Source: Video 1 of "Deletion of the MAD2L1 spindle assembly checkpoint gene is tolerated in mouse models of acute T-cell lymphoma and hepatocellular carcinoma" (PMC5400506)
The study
The authors made mice with a conditional (floxed) allele of Mad2l1, a gene of the spindle assembly checkpoint, which normally delays exit from mitosis until chromosomes are properly attached to the spindle. They delete it in T cells and hepatocytes, with or without Trp53, and study the effects on the animals' tissues and chromosomes. They also test checkpoint function in cultured cells.

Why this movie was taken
It belongs to the cell culture test. Mouse embryonic fibroblasts (MEFs) from Mad2l1 f/f embryos carry a retroviral doxycycline-inducible Cre, used to delete Mad2l1; the caption does not separately state doxycycline addition. Cells are in nocodazole (250 ng/ml), which depolymerises microtubules. Green is H2B-GFP, labelling chromatin. Single panel, fluorescence time-lapse on a DeltaVision Elite. The printed clock runs from 168:07.559 to 398:07.945, read as minutes:seconds, so 116 frames at about 2 min each, if evenly spaced. Scale bar 20 µm.

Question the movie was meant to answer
If a cell enters mitosis in nocodazole, what does its chromatin do, and how long does it stay in mitosis?

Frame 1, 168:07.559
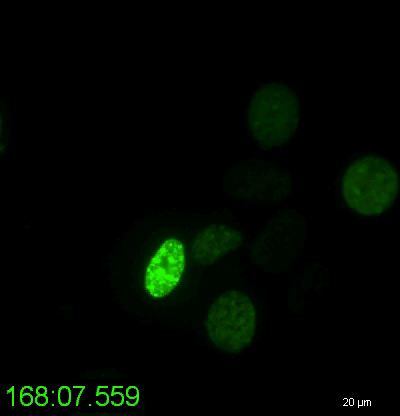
These mouse fibroblasts carry their chromatin tagged with H2B-GFP, so the marker reports how the DNA is packed, but not microtubules, Mad2 or the cell outline. On entering mitosis, a cell normally condenses its chromosomes, breaks down the nuclear envelope and attaches kinetochores to spindle microtubules. From other work, unattached kinetochores convert Mad2 into a form that binds Cdc20 and helps build the complex that inhibits APC/C, sparing cyclin B and securin. Nocodazole leaves kinetochores with nothing to attach to, so a checkpoint-competent cell should stay condensed for hours. A cell that has lost Mad2 should degrade cyclin B anyway and decondense without segregating its chromosomes. Time spent condensed therefore reads out the checkpoint, although the frame cannot show whether Mad2l1 has been deleted in any given cell.

For now, all clearly visible cells appear to be before mitosis, with smooth-edged, oval to lobed nuclei and no compact chromosome mass. The brightest nucleus probably just expresses more H2B-GFP. Its coarse clumps and darker gaps fit mouse chromocentres and nucleoli, but early prophase condensation is possible. The mottled nucleus below it raises the same question. Only later frames can tell whether either is entering mitosis.

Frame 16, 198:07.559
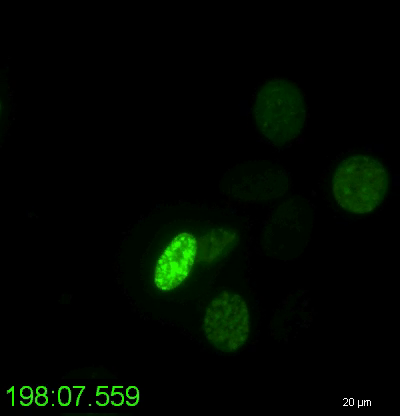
The lower mottled nucleus is probably entering prophase. Over 30 minutes its H2B-GFP gathers into coarser clumps with clearer gaps between them, and the nucleus becomes slightly narrower. This fits condensin and mitotic kinases beginning to compact the chromosomes, which needs no microtubules, so nocodazole should not block it. The chromatin still fills a smooth oval, so the nuclear envelope is probably intact and the checkpoint clock has not started. A change in focus or nuclear rotation could also sharpen the texture.

The brightest nucleus also rearranges its clumps, and its central gap becomes less distinct, but rotation could explain this and its stage remains uncertain. It moves by about a fifth of its own length until it meets or overlaps the lobed nucleus. Other nuclei shift in different directions, so this is not simply stage drift; with microtubules presumably lost, actomyosin contraction is a likely driver. No cell shows a compact mitotic chromosome mass yet.

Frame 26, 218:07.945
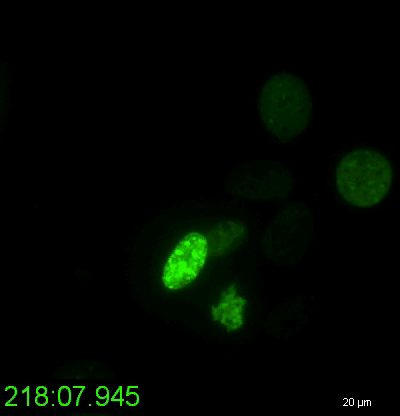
The lower mottled cell has entered mitosis, confirming that its nucleus was in prophase. Its chromatin first resolves slowly into separate condensed clumps within a shrinking but still smooth oval. Then, between about 214 and 218 minutes, it collapses into a jagged mass covering roughly half the former area, with chromosome arms probably forming the projections. Losing the smooth boundary this abruptly implies nuclear envelope breakdown, as Cdk1-cyclin B disassembles the lamina. The brighter H2B-GFP fits the same histones packed more tightly.

Nocodazole should prevent a spindle from gathering these chromosomes. In human cells, actomyosin on nuclear envelope remnants pulls chromosomes inward at this stage, largely without microtubules (PMC6634967), and something similar may act here. Kinetochores are now exposed but should lack microtubules, so the mitotic clock starts at about 216 minutes. Entry itself does not tell us whether Mad2 is present.

The brightest nucleus stays smooth and oval with its clumped texture little changed, which makes prophase less likely there.

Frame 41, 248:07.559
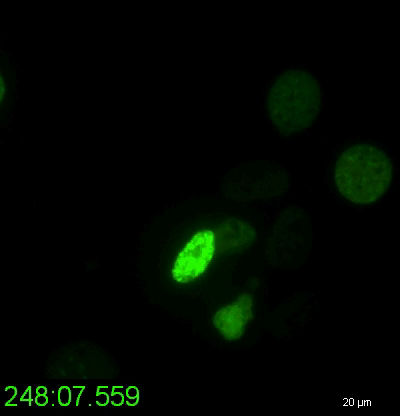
The lower cell has left mitosis without dividing its chromosomes, although nocodazole should leave its kinetochores unattached. Its chromatin contracts into the tightest clump at 226 to 228 minutes, begins to expand by 230 to 232 as its jagged arms blur, and swells into a dimmer, smooth, lobed nucleus by 248. Decondensation therefore begins only about 15 minutes after envelope breakdown. Other fibroblasts of this kind stay arrested in nocodazole until cyclin B is lost, and blocking the checkpoint kinase Mps1 releases them quickly (PMC5025047). This exit therefore strongly suggests Mad2 loss: APC/C-Cdc20 probably destroyed cyclin B unrestrained, and phosphatases reversed Cdk1's work. Genotype and drug action in this cell remain inferred.

No two equal sets separate, and the main mass keeps its premitotic H2B-GFP total to within a few per cent, so it probably holds nearly all of a doubled genome. At about 238 a small knob parts from the lobe and moves visibly away before returning closer. It carries between 1 and 2% of the nuclear signal, roughly one small chromosome's worth. In other cells, BAF cross-bridges chromosomes into one nucleus (PMC11835388); this knob probably lay outside the cluster and is a likely micronucleus. Without a spindle, cortical contraction may have moved it.

The brightest nucleus narrows slightly but keeps its smooth outline. Its clumps look coarser, yet near-saturated signal hides detail, so prophase is not excluded.

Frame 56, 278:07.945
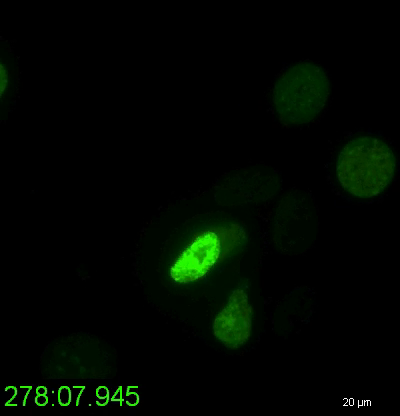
The lower cell is rebuilding an interphase nucleus, confirming that it left mitosis. Its undivided chromatin keeps spreading and dimming, and the nucleus lengthens into a pear shape, mostly by about 268 minutes, then changes little. A resealed envelope importing proteins through new pores, with lamins and chromatin loosening as Cdk1 substrates lose their phosphates, would explain this growth. The fine granular texture with a brighter centre fits chromocentres re-forming. The cell is now probably in a G1-like state with a doubled genome, and it shows no sign of condensing again. The lobe has become the tapered end of the nucleus, which suggests that the chromosomes there share its envelope. The faint body near the tip fades, so whether it is a micronucleus remains unsettled.

The brightest nucleus keeps its smooth outline, so its envelope has probably not broken down. Its clumps stay coarse, but the central gap becomes clearer, perhaps a persisting nucleolus, which would argue against late prophase.

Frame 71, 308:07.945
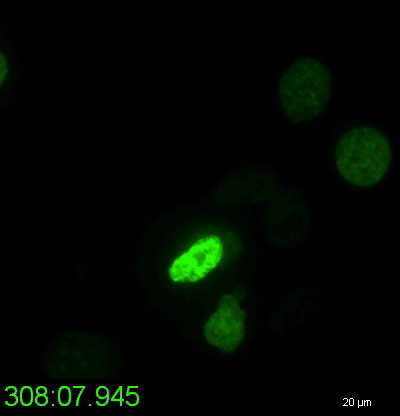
The lower cell stays in interphase, about 70 minutes after its chromatin began decondensing. Its nucleus no longer grows noticeably, pausing at roughly three quarters of its premitotic area; slow import or a cell not yet respread could hold it there. Its H2B-GFP becomes more even as the bright centre softens, consistent with further chromatin relaxation. The tapered end becomes a blunt lobe set off by a shallow neck, which fits an envelope formed around an unevenly clustered, unsegregated chromosome set, although cytoskeletal squeezing could also shape it.

The faint body beside this lobe is distinct again from about 298 minutes, so its earlier fading was probably a focus change rather than loss. A micronucleus is now more plausible, but a thinly joined bleb remains possible.

The brightest nucleus has not entered mitosis: its outline stays smooth and its gap shrinks but persists, as a nucleolus would. More than two hours of coarse clumping without envelope breakdown makes ordinary prophase unlikely. No other visible cell shows a mitotic mass, so the movie still offers only one mitotic duration. The upper of the two neighbouring cells farthest from the brightest nucleus looks slightly more mottled after about 300 minutes, too little yet to call prophase.

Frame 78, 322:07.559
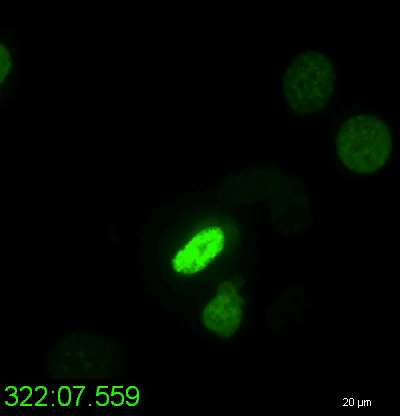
A second cell, the upper of the two neighbouring cells farthest from the brightest nucleus, is probably entering early prophase. Its H2B-GFP gathers into distinctly coarser clumps by 322 minutes, its texture about a third stronger than in the first two hours. Its round neighbour's texture stays unchanged, so a focus shift is a less likely explanation than condensin beginning to act. The chromatin still fills a smooth oval, so the envelope is probably intact.

The first cell remains in interphase about 90 minutes after decondensation began, with no sign of re-condensing. This makes its mitotic exit look stable rather than a brief loosening during an arrest. Its blunt lobe becomes rounder and its neck more distinct. The envelope probably keeps the shape of the unevenly clustered chromosomes, while lamina tension or actomyosin squeezing remodels it; slight rotation could also sharpen the neck.

The faint body keeps its place beside the lobe while the nucleus moves about a quarter of its own length. This supports both belonging to the same cell, but does not separate a micronucleus from a tethered bleb. Several neighbouring nuclei shift the same way by differing amounts, so part of this movement may be stage drift.

The brightest nucleus keeps its smooth outline and central gap, again consistent with an intact envelope and a persisting nucleolus.

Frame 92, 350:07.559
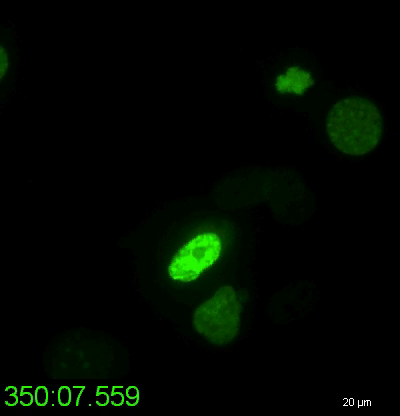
The second cell, the upper of the two neighbouring cells farthest from the brightest nucleus, has entered mitosis and gives an independent checkpoint test. Its prophase clumps sharpen into discrete condensed bodies by 336 minutes while still filling the oval nucleus. By 338 to 340 the chromatin has drawn inward and lost its smooth boundary, placing envelope breakdown at about 338. It then packs into a dense, lobed mass under a third of the nucleus's former area by 350. With microtubules presumably absent, actomyosin or chromosome clustering probably gathers it; it forms no clear metaphase plate or separating sets. At only about 12 minutes, it is where the first cell was at its tightest, so this cannot yet distinguish arrest from early exit.

The first cell's nucleus grows again after its long pause, widening and dimming as its neck becomes shallower, and by about 348 covers roughly nine tenths of its premitotic area. Continued import and chromatin relaxation, or flattening as the cell respreads, could explain this. From about 338 a small chromatin-poor gap opens in its main body and persists, perhaps a nucleolus re-forming as the cell settles into a G1-like state.

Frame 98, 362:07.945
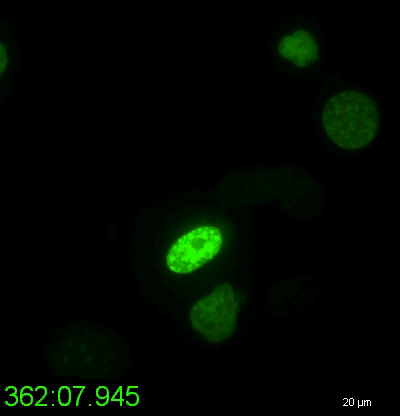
The second cell is leaving mitosis without segregating its chromosomes, repeating the first cell's course. Its lobed chromatin mass holds until about 352 minutes, then from 354 to 356 it starts to spread and dim, its knobs merging into a broader, blunter outline by 362. Decondensation therefore begins roughly 16 minutes after envelope breakdown, close to the first cell's 15. Two independent exits this fast, where a working checkpoint should hold for hours, make Mad2 loss with unrestrained APC/C-Cdc20 activity more convincing, and a single stressed cell less likely. The still-uneven edge suggests envelope re-formation around one cluster has only begun, so restitution into a single nucleus is not yet shown.

Relative to its round interphase neighbour, the mass also shifts by about half that nucleus's diameter, partly sideways and, from about 358, increasingly away. This is far more than the small shared drift. Without a spindle to position it, cortical actomyosin contraction during exit probably pushes it.

The first cell remains in interphase, and the brightest nucleus keeps its smooth edge and central gap.

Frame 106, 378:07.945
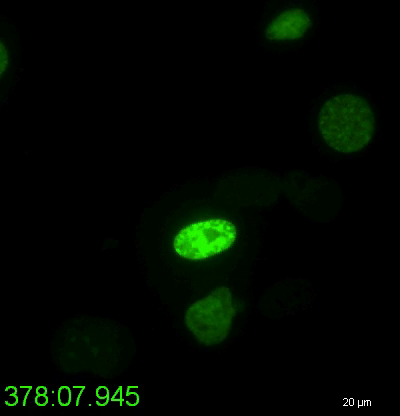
The second cell is packaging its unsegregated chromosomes into a single nucleus, the restitution I could not yet claim. By about 368 minutes its knobbed chromatin mass has begun to lengthen, and by 378, roughly 40 minutes after envelope breakdown, it is a smoother oval with one tapered end. Envelope membranes and lamins are probably sealing around one cluster. No sister set or micronucleus is visible, and the total H2B-GFP matches that before mitosis, so a whole missing set is unlikely, although a single out-of-focus chromosome could be missed. The nucleus is still smaller and denser than its round interphase neighbour, so import-driven swelling has barely begun.

This nucleus moves farther from that neighbour by about a third of the neighbour's diameter by 368, then slows as it elongates. Cortical contraction followed by re-adhesion and spreading would fit, but the cell outline is unseen.

The first cell stays in interphase, with its faint body still beside the lobe. The brightest nucleus rotates and lengthens slightly while its central gap widens, again arguing against imminent mitosis.

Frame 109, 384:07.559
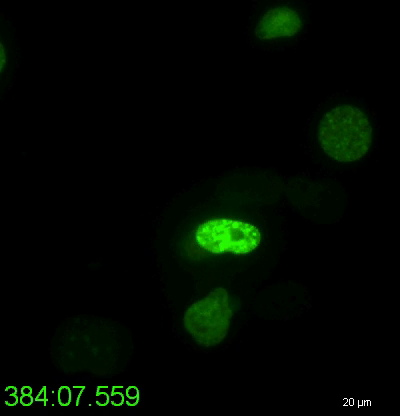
The brightest nucleus shifts abruptly through its cell and is deformed, rather than entering mitosis. In six minutes it travels about a third of its own length, nearly half of that in the first two minutes before slowing, while the first cell's nucleus nearby hardly moves. It also swings round and develops a dent on one side by 380 to 382 minutes, which becomes shallower by 384. In the same minutes the round nucleus and the second cell's nucleus each move about a fifth of their length in other directions, widening the gap between them, while several dimmer nuclei stay almost still. Stage drift is therefore unlikely; bursts of actomyosin contraction would fit. In other cells, microtubule loss by nocodazole releases GEF-H1, which activates RhoA (PMC7399486), but nothing here reports contraction. The persistent central gap and smooth edge again suggest a nucleolus and an intact envelope. A dim body appears where this nucleus had been, perhaps a nucleus it previously covered, though a bleb or micronucleus is possible.

The second cell's nucleus becomes smoother and keeps its tapered end, about 46 minutes after envelope breakdown, consistent with continued chromatin relaxation in one nucleus. It does not clearly enlarge. The first cell stays in interphase; its lobe narrows again, and the faint body remains beside it.

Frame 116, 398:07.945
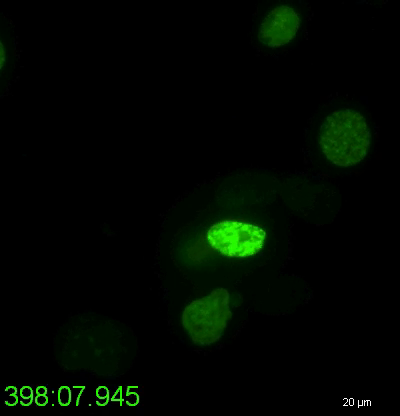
The second cell is settling into interphase with one undivided nucleus, about an hour after envelope breakdown. Its tapered end shortens until the nucleus is a blunt, smooth oval, mostly from about 392 minutes. This fits a resealed envelope whose lamina and imported contents even out its shape, although rotation could contribute. It enlarges by roughly a tenth in these minutes but still covers only about half its premitotic area.

The first cell remains in interphase more than 160 minutes after decondensation began. Its faint companion now looks rounder and more distinct from the lobe, favouring a micronucleus, though a thin tether could be invisible.

The brightest nucleus loses its dent by about 392 minutes and shortens, probably through elastic recovery as squeezing eases. It shifts by another seventh or so of its length, exposing more of the dim body and favouring a separate, out-of-focus nucleus there. Its persistent gap again argues against mitosis.

Both observed mitoses therefore ended within about 20 minutes without visible segregation, despite nocodazole. That strongly suggests checkpoint failure, although the movie shows neither Mad2 loss nor a checkpoint-competent control.

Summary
Normally, kinetochores lacking microtubules use Mad2 to restrain APC/C, keeping cyclin B high and chromosomes condensed. In these nocodazole-treated fibroblasts, H2B-GFP shows two cells condensing normally but failing to hold that state. The first, already in prophase by 198 minutes, loses its smooth nuclear boundary at about 216, marking envelope breakdown. Its chromatin is tightest at 226 to 228, starts expanding by 230 to 232, sheds a small knob at about 238 and forms a lobed nucleus by 248. That nucleus stays in interphase to 398, with the knob as a faint companion and a nucleolus-like gap from about 338. The second cell is in early prophase by 322, resolves condensed clumps by 336, loses its envelope at about 338, packs its chromatin by 350 and begins decondensing at 354 to 356. It builds one nucleus by 378, which is smooth by 398. Neither separates two chromosome sets, and each main nucleus emerges with its premitotic H2B-GFP total to within a few per cent, so each probably holds a doubled genome. The likely mechanism is unrestrained APC/C destroying cyclin B. The other clearly visible cells stay in interphase, including the brightest, whose smooth edge and nucleolus-like gap persist.

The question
Chromatin condenses, gathers into one compact mass, then decondenses into an undivided nucleus. From envelope breakdown to the start of decondensation takes about 15 minutes in the first cell (frames from 214 to 248) and about 16 in the second (338 to 362, with the nucleus finished by 398), each to within a frame or two of 2 minutes. The movie answers clearly what chromatin does and how long these two mitoses last. It answers only partly why. Other fibroblasts of this kind stay arrested in nocodazole until cyclin B is lost, and Mps1 inhibition releases them quickly (PMC5025047), so Mad2 loss is the likely explanation. The lack of a plate or separating sets fits an absent spindle, but neither deletion, drug action nor a competent control is shown. Two cells also cannot give the population's spread.

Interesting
1. In the first cell a knob parts from the lobe at about 238, during exit, with 1 to 2% of the nuclear signal, about one small chromosome's worth. It stays with the nucleus to the end, even through a shift of a quarter of the nucleus's length. It is probably a micronucleus formed from unclustered chromosomes, while the second cell shows none. I am moderately sure; a tethered bleb could look the same. Confocal stacks with lamin B1, centromere and BAF staining would decide.

2. The rebuilt nuclei recover size slowly and unevenly. The first pauses at roughly three quarters of its premitotic area from about 268 to 322, then reaches about nine tenths by 348; the second is still about half its former area at 398. Import or cell respreading may be limiting. I am fairly sure of the lag, not the cause; measuring nuclear volume, NLS-reporter import and cell spreading would separate these.

3. Between 378 and 384 the brightest nucleus travels about a third of its length, rotating and denting, while two other nuclei shift in different directions and dimmer ones hardly move. It may pass over a dimmer nucleus seen on one side early and the other late. RhoA-driven contraction after microtubule loss is plausible but a guess; ROCK or myosin inhibition with a membrane marker would test it.

